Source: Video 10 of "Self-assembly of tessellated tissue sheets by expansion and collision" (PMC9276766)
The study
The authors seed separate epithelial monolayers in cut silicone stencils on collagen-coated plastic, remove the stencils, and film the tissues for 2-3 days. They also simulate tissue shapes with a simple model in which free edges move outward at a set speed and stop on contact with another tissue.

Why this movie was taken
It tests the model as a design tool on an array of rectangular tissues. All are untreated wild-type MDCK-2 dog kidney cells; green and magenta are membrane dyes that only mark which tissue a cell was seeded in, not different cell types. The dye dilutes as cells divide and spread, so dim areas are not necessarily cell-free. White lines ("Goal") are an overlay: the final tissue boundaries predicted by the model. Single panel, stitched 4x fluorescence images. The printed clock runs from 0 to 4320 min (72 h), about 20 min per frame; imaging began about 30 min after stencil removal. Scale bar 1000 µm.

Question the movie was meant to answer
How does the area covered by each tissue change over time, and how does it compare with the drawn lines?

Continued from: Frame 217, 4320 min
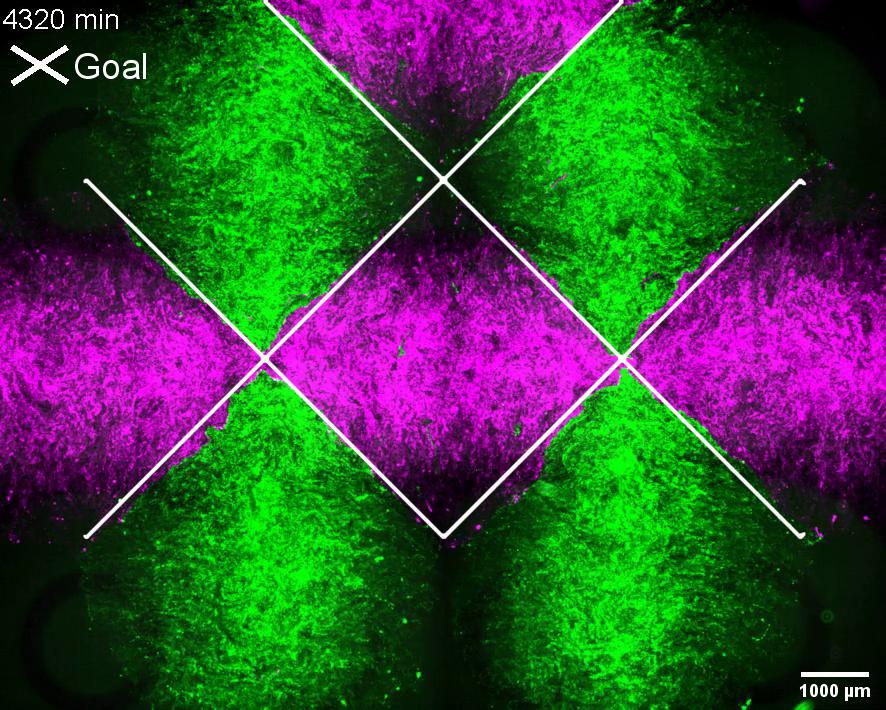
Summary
Each MDCK sheet is a migrating epithelium whose edge cells crawl over collagen while followers, spreading and division fill in behind; crawling stops where sheets meet. Cadherin and integrin roles are known from other work, not shown here. Edges barely moved for about 80 min, then multicellular fingers lined most margins by 280 min. Free long sides then advanced at roughly 25-35 µm/h for most of three days, while some narrow ends moved more slowly; freely expanding MDCK sheets elsewhere hold about 30 µm/h [PMC7498264]. Collisions began at about 1360-1500 min beside the tips, and cells largely filled both side corners by 2420 min. Seams then lengthened like zips. Established seams slid locally by up to about 0.15 mm until roughly 2960 min, in both directions, then held. Tissue cores slowed from 9-14 to about 1 µm/h while fronts kept their pace. The central tissue's growth faded because its open border shortened, not because its fronts clearly lost motility. By 4320 min it nearly filled its predicted diamond, although dim dye hides whether the last upper gap had sealed. Division and spreading cannot be separated with these dyes.

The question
The movie answers this clearly for the central tissue and partly for the rest. Central area rose about sixfold, from roughly 2.3 mm² (17% of the diamond) at 0 min. Coverage of the diamond was nearly 60% by 1360, 80-83% by 2420, about 94% by 3340 and 98-99% by 4320 min. Growth was fastest relative to size early (about 85% in the first 9 h), then saturated. Including overstep beyond the lines, the final tissue is probably about 5% larger than predicted. Neighbours also widened, from about 0.7 mm to roughly 5 mm for the upper pair, but cropping or missing outer lines prevent full area comparisons. Seams mostly follow the lines (1880-4320 min), with local offsets of 0.1-0.3 mm. Dim margins make late areas approximate.

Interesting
1. Late expansion is concentrated near free margins. Dye texture in the cores of the central and upper tissues drifts at 9-14 µm/h around 1880-2420 min, 2-3 µm/h by 2960-3320 and about 1 µm/h after 3480, while fronts keep near 30 µm/h. A foreign-dye cluster in the upper-right tissue agrees, moving only about 0.1 mm after 2420 min. Core cells may be crowded; in large MDCK sheets elsewhere the core becomes dense and nearly stops cycling while edge speed is unaffected [PMC7498264]. Confidence in the slowdown is high, in crowding moderate. Nuclear tracking with a FUCCI cell-cycle reporter would test this.

2. Seams are not frozen by contact. Between 1880 and 2960 min the central tissue slides 0.1-0.15 mm into the upper-left tissue, yet gives back about 0.1 mm on parts of the lower-right seam; after that, offsets last to the end. In the study's close-up collision movies, a matched pair's boundary wanders locally by only about 0.03-0.04 mm, whereas width- or density-mismatched pairs shift by about 0.13-0.15 mm. Local density mismatch is therefore a plausible cause, later locked in as both sides slow, but density is not measured here. Counting nuclei beside each seam, or matching seeding density, would test it.

3. Dye texture becomes streaked, with an apparent swirl persisting in the upper-left tissue from 2420 min. Flow measured from the dye texture is outward there and fades, without sustained rotation, so the swirl is probably a fixed pattern of stretched lineages or a relic of earlier motion. Expanding MDCK sheets can form millimetre-scale vortices [PMC7498264], but early rotation could not be measured in the saturated core. Nuclear tracking from release would distinguish these.

